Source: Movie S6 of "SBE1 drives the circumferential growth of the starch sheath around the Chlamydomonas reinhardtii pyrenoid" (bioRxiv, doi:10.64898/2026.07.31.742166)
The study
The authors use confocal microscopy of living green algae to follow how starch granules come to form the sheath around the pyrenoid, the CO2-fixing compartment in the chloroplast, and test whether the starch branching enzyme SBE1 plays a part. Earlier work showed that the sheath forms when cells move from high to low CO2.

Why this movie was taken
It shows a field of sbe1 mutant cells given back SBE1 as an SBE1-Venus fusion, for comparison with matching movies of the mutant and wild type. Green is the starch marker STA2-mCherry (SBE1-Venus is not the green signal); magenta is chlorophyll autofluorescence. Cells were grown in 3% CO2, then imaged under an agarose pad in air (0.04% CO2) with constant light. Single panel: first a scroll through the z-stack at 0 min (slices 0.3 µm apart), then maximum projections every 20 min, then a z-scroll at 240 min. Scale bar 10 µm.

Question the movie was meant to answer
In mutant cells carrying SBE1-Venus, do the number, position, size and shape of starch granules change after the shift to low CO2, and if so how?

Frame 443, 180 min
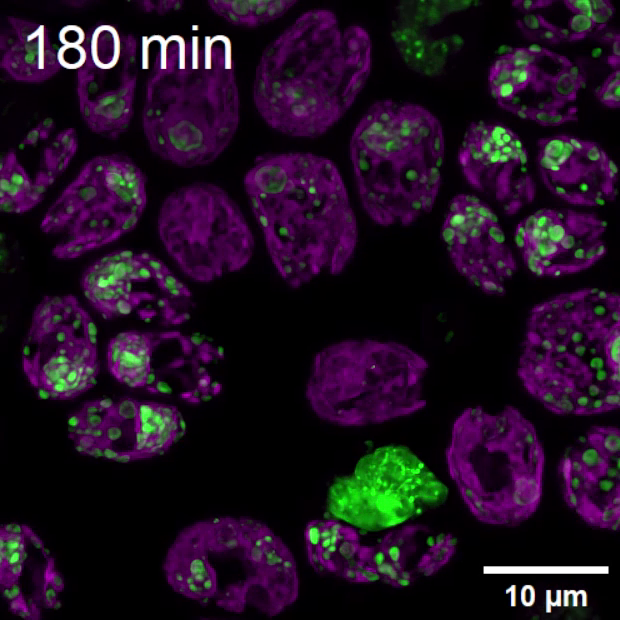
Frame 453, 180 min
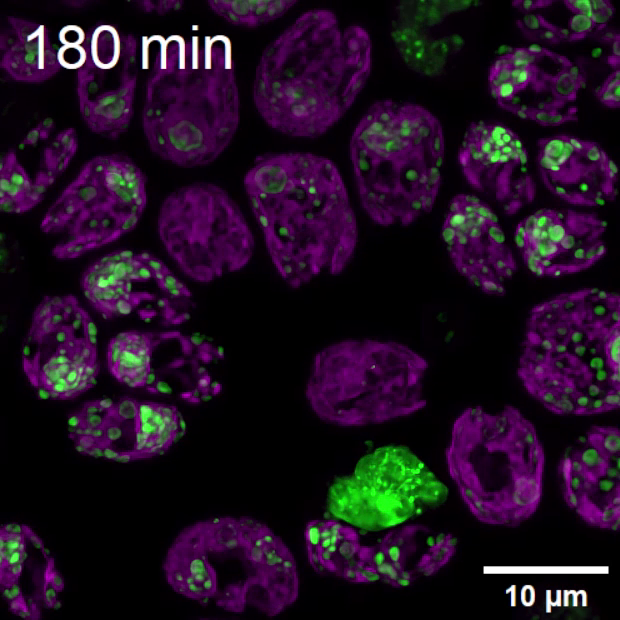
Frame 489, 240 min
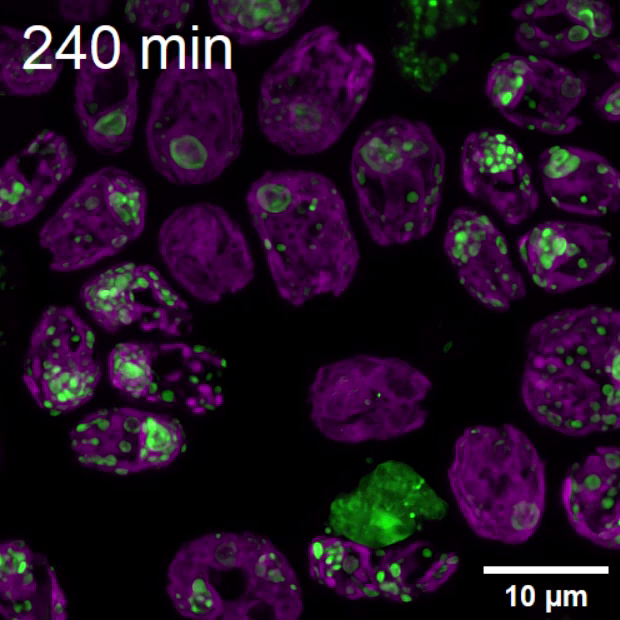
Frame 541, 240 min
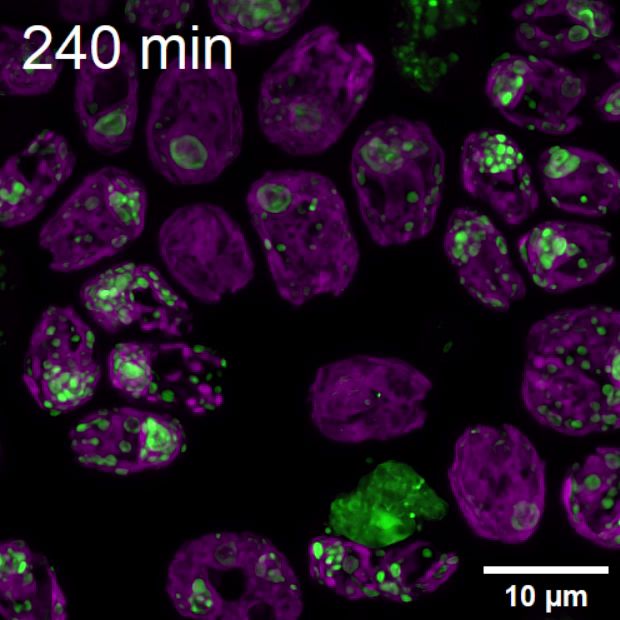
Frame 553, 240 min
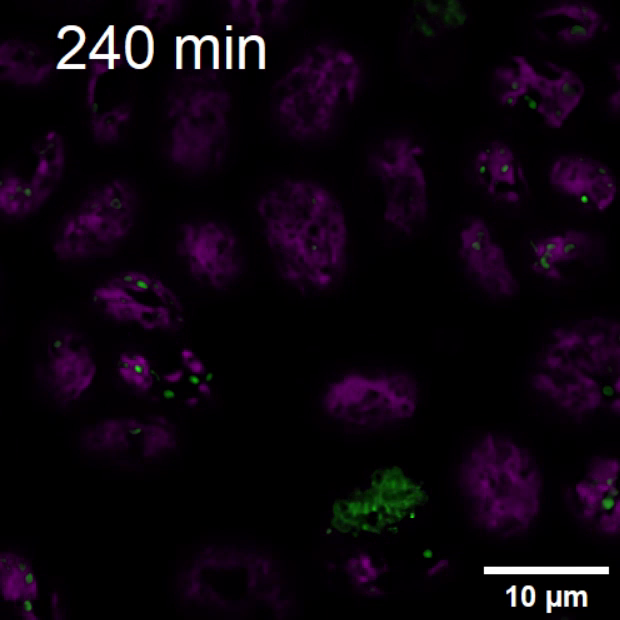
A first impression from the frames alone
STA2 traces a branching network of lines over the pyrenoid region, as if concentrated at seams or growing edges of sheath plates. Seen: at 200-240 min the shell of the starch-poor cell is crossed by brighter lines that divide it into facets. In the nearly unlabelled cell, the only basal STA2-mCherry is a set of faint branching lines over a round, chlorophyll-poor space. Known: the sheath is built of several starch plates, and STA2 binds granules. Inference: STA2 may be enriched at plate margins, so plates could grow at their edges and meet at seams. The lines in the low-marker cell are informative because little face signal hides them. Alternatives are overlapping plate rims adding up in projection, plates seen edge-on, or marker excluded from plate faces.

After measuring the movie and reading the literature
Starch-marker seams not shown; mostly projection effect
In the one starch shell measured in detail, the bright lines fit stacking of curved layers and whole bright plates rather than strongly marked joins, while a second, very faint cell has real thin lines whose cause could not be tested.

What could not be tested comes first: no movie has an independent starch, Rubisco or tubule signal, so STA2 per unit starch at plate joins cannot be measured, and the joins themselves are inferred. The sensitivity control also came out limited. Synthetic seams at twice ring brightness were recovered 6 of 6, but at 1.5 times only 2 of 6 by position and 1 of 6 as narrow peaks.

The first reader saw STA2-mCherry lines over two pyrenoids and proposed enrichment at plate seams or growing edges. The two cells differ.

In the starch-poor cell A, arcs cross the shell at 180-240 min. In its three mid-slices, where plates are edge-on, 0 of 10 maxima are as narrow as the recovered 2x seams; they span 0.46-1.67 um, mostly plate-sized. The projection draws its brightest pixels from nested slices, and its inner/rim ratio at 240 min, 0.43, is near a simulated uniform shell (0.38-0.44). The earlier values, 0.23-0.38, are mostly lower, so label or coverage is uneven. Strong seam enrichment is thus not seen in this cell; weak enrichment remains possible.

Other movies give partial support. In wild-type S7, 3 of 16 maxima in 5 usable rings are narrow, which counts against a complete rejection. In S4, 1 of 2 pyrenoids analysed clearly keeps its original granule body brightest (237-255, part saturated) above new shell (70-140); the other is mixed. Fig. 3 of the paper shows bright bodies too, though thicker bodies would look bright anyway. In the sbe1 mutant some round granules look hollow by eye, so a bright rim alone does not indicate plate spreading.

The nearly unlabelled cell B does carry faint lines and a blob (41-47 of 255), repeated in both z-scrolls (r = 0.97). They lie inside the chloroplast cup, are bright in two slices, are missing from the middle of the space, and are seen at 240 but not 200-220 min. Zeros around them suggest a clipped, broader signal. A small granule with the outline of a starting sheath is the likeliest reading, but that is inference from one cell.

An interface pattern is known for LCI9, as stated in PMC10473203; SAGA1 marks tubule entry points (PMC13167743). Neither is shown for STA2 in what I read.

Verdict: lines exist in 2 of 2 cells, but the seam reading is not supported in 1 and untestable in the other. Cell A is best read as projection plus uneven plate label. What is left is one faint cell, worth a look at the raw stack with the black level lowered.

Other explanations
1) STA2 enriched at seams or growing edges: about 10%. For: thin lines in B; 3 of 16 narrow maxima in S7. Against: 0 of 10 in cell A, dimmer new shell in S4 pyrenoid d. The decisive test, STA2 per unit starch with an independent starch or thickness signal, cannot be run on these movies.
2) Marker excluded from plate faces: about 15%. Hollow granules in the sbe1 mutant (S5, by eye) would fit surface-biased label in general; not quantified.
3) Lines in B follow gaps or tubule entry points: about 20% for B. Chlorophyll level (blue channel) on lines is not raised (21-24 against 22-28 nearby); there is no tubule or Rubisco marker.
4) Codec or display floor makes all of B's pattern: about 10%. Against: recurs in both scrolls, but both come from the same source slices.
5) Debris of the dying cell: about 3%; lines lie inside the chloroplast cup.

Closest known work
Nearest: the source paper (PMC13484568, read by DOI): same marker and sheath assembly with plate-resolved STA2 (Fig. 3); no claim of STA2 at seams.
PMC10473203 (opened): states that LCI9 was localized to starch plate interfaces, citing Mackinder 2017, which I could not open. An interface pattern is thus known for another protein.
PMC13167743 (opened): SAGA1 in puncta at tubule entry points, SAGA2 along the rest; STA2-Venus a well-defined ring; no STA2 network in the passages read.
PMC8626487 (opened passages): Arabidopsis GBSS makes amylose inside granules; not a map of the algal protein.
Left as new: only cell B's faint lines, one cell, cause unknown.

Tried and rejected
Random codec noise for B (r = 0.97 between scrolls). Chlorophyll bleed-through (no rise on lines). S4 ring kymographs for front speed: fitting jumps and saturation made them unusable. Automatic S7 ring finding took in two text-overlay objects; without their two maxima, 16 maxima in 5 rings remain, median about 0.79 um (the a check printout of 0.89 um includes them). Some S5 and S6 crops in a check missed their targets. The first draft gave 5 of 6 recovered synthetic seams; the output shows 6 of 6 at 2x.

